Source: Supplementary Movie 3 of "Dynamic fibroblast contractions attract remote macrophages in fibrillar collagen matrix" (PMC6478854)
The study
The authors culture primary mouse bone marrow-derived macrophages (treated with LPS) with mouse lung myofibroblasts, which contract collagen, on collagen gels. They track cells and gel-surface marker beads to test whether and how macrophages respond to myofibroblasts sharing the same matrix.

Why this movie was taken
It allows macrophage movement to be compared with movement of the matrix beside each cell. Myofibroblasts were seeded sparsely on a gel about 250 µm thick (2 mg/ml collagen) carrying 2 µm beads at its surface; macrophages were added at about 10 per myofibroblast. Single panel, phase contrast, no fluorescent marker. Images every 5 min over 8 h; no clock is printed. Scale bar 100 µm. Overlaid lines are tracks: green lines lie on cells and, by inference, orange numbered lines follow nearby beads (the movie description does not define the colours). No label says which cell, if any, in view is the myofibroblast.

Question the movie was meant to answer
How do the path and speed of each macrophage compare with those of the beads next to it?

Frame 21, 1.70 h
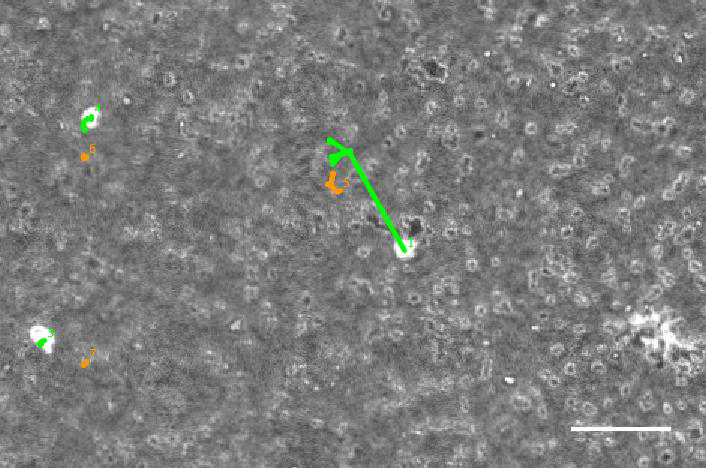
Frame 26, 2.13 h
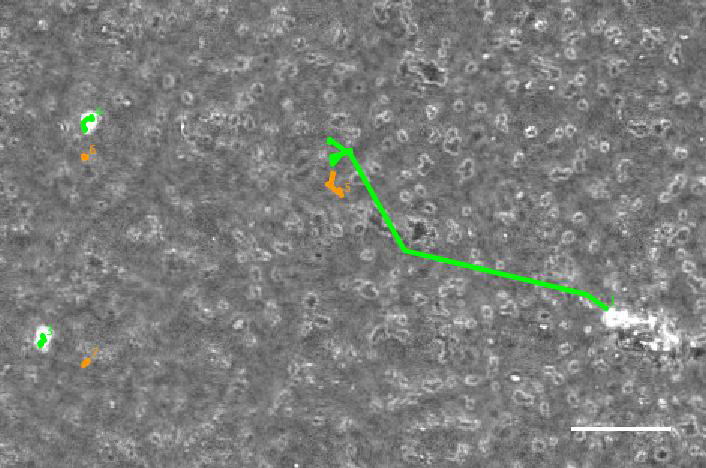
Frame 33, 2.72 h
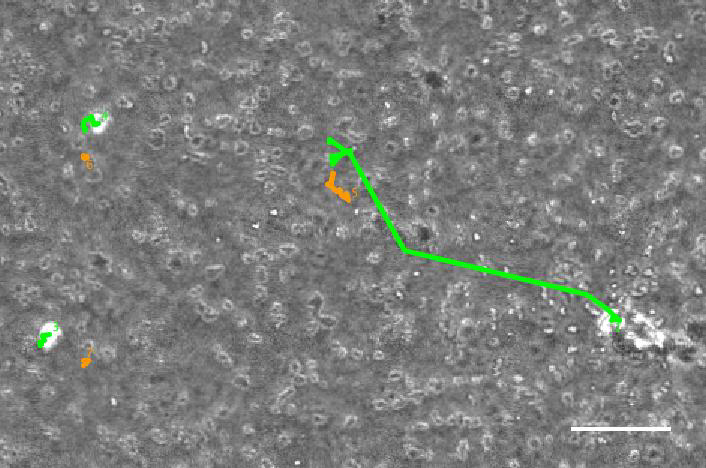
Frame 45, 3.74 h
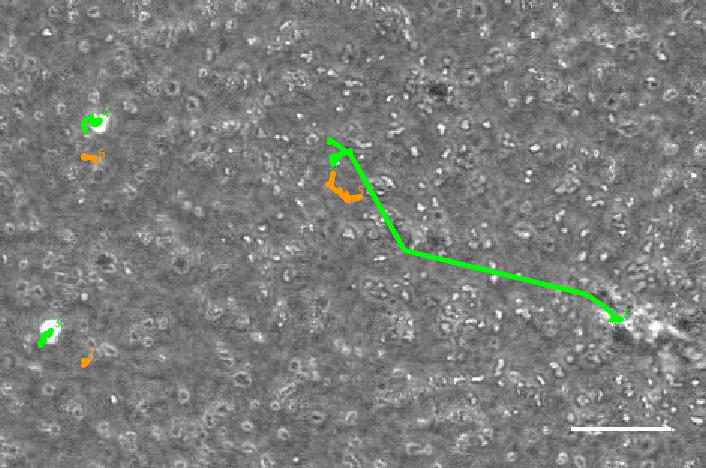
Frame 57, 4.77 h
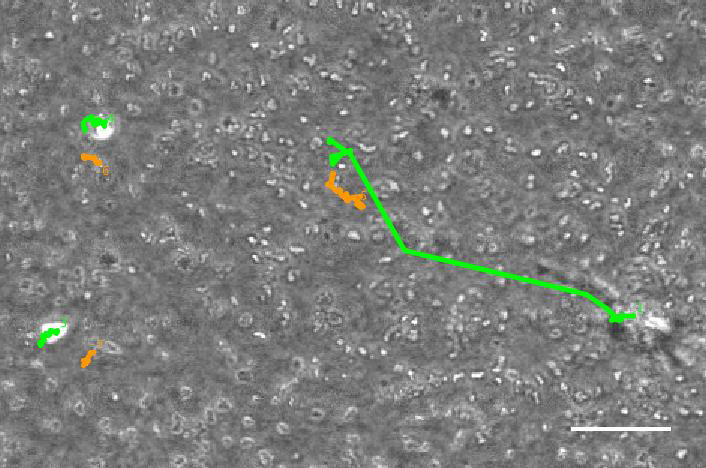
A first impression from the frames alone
Stop-and-go hops of rounded macrophages, far faster than ordinary macrophage crawling. Seen: both runners rest for long periods, then move tens of µm to over 100 µm between 5-minute frames (about 9-21 µm/min). They stop, change heading and go again, keeping a rounded, phase-bright body with no visible leading lamella. The second run includes a sideways, slightly backward step before it heads on. Neighbouring beads move only a few µm in the same intervals. Known: adhesive, mesenchymal macrophage crawling is usually about 1 µm/min or less, so these bursts look more like leukocyte amoeboid motion, or like release and re-catching. Inference: the cell may alternate between an anchored sensing state and a low-adhesion moving state, so its response would lie in when it lets go and which way it leaves. Partial detachment with rolling is the main rival, and the cells' identity is inferred.

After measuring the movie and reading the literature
Round macrophages hop toward the contracting fibroblast
Two of three round macrophages sat almost still, one for over six hours, and then covered about 300-470 µm of path, mostly toward a contracting fibroblast, in sudden five-minute jumps of up to about 100 µm; whether they run actively or come loose and roll or slide is untested.

What is untested comes first: no one has measured height, rolling or actin in these hops, so their cause is open, and my test for a dimple in the gel came out negative.

What is seen is firm. Macrophages near a contractile myofibroblast are said to move at about half a micrometre per minute. Here 2 of 3 do something else. The central cell shifts by 2-17 µm per frame until frame 19, then steps 30, 78, 88 and about 108 µm and reaches the myofibroblast. The lower cell rests over six hours, then steps 61, 85, 59, 80, 91 and 48 µm, with dwells of 4-8 µm and one sideways, slightly backward leg. It halts about 220 µm short. The upper cell never exceeds 7.5 µm per frame. Frames are not spliced or shifted and local matrix moves at most about 0.5 µm per frame in the runs. Absolute size is uncertain up to twofold between movies.

It repeats in 1 of 3 other movies. In Movie 2, 52 hops longer than two cell diameters have a visible cell at both ends in successive frames; 50 point inward, from all four quadrants, and their mean vector is nearly zero. That rules out one uniform current there. With a needle and no myofibroblast only 1 hop passes the same check. The flow movie has none, but its frame interval is uncertain.

Two causes stay close. Loose cells may let go, roll or slide and be caught again (45%): macrophages of this kind crawl at about 0.6 µm/min and rounded, integrin-deficient ones are slower without a chemical attractant, and by calculation a loose cell needs only a few degrees of slope. Against it, no dimple was found, halo brightness rises in only some moving frames, and one leg goes backward. Active low-adhesion running (37%) explains the aim equally well but no polarity is visible at 5 min.

The source paper prints these tracks in Fig. 2d and averages them. Fig. 6a reports a rest-to-run switch within one frame, mean about 12 µm per 5 min, triggered by bead steps of 4 µm; I found no such bead step here. The supplement, read in full with its three figures, describes no hops.

Left as new is the repeated, aimed hop of a rounded cell. Dead cells or inert spheres in the same dish, imaged every few seconds with height, would decide.

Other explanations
1. Active low-adhesion (amoeboid) running between anchored states, the first reader's idea. About 37%. FOR: 50 of 52 Movie 2 hops and all long steps here aim at the myofibroblast; no dimple found; stop, turn and restart. AGAINST: BMDM in matrigel average about 0.6 µm/min and integrin-deficient rounded ones are slower without C5a; alpha2beta1 block lowers speed to 0.29 µm/min; no polarity or protrusion resolved at 5 min.
2. One uniform medium current. About 3%. FOR: both runs here go right. AGAINST: Movie 2 hops are inward in all four quadrants, mean vector near zero (0.3, -0.4 px). A converging local flow is not excluded (about 7%); free particles were not tested.
3. Matrix or hidden process pulling the cell. About 5%. AGAINST: texture moves <=0.5 µm per frame; a thin process would be invisible.
4. Identity error. About 3%. AGAINST: intermediate frames are seen and rest sites vacated.

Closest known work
PMC6478854 (source, opened): nearest. Same: cells, rest-to-run switch within 5 min, approach to the myofibroblast. Left as new: repeated hops with dwells, steps of 48-108 µm, rounded form, no local bead burst at onset.
PMC8963880 (opened, passages): BMDM in 3D matrigel about 0.6 µm/min, elongated; integrin-deficient ones round and slow, but wild-type speed toward C5a. Same cell type; no fast hopping.
PMC6167950, PMC6262406, PMC8115330 (abstracts only): amoeboid/mesenchymal modes or integrin-dependent migration; no hops in the abstracts.
No paper on passive rolling into a contraction dimple in the one search made.

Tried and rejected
Splicing and drift: rejected. Dragging at onset: rejected within limits. Dimple from bead focus: the distance-binned values looked radial, but the tile map and plane-versus-radial fit did not support it. Uniform current: rejected by Movie 2 quadrants. Earlier unsigned count in Movie 2 (79 segments, 81% radial) replaced by the signed, checked count. Wrong scale for Movies 2 and 4 and blob linking with false links discarded; first tracker lost the lower cell, replaced by seeded measurement. No scale bar found in Movie 2.

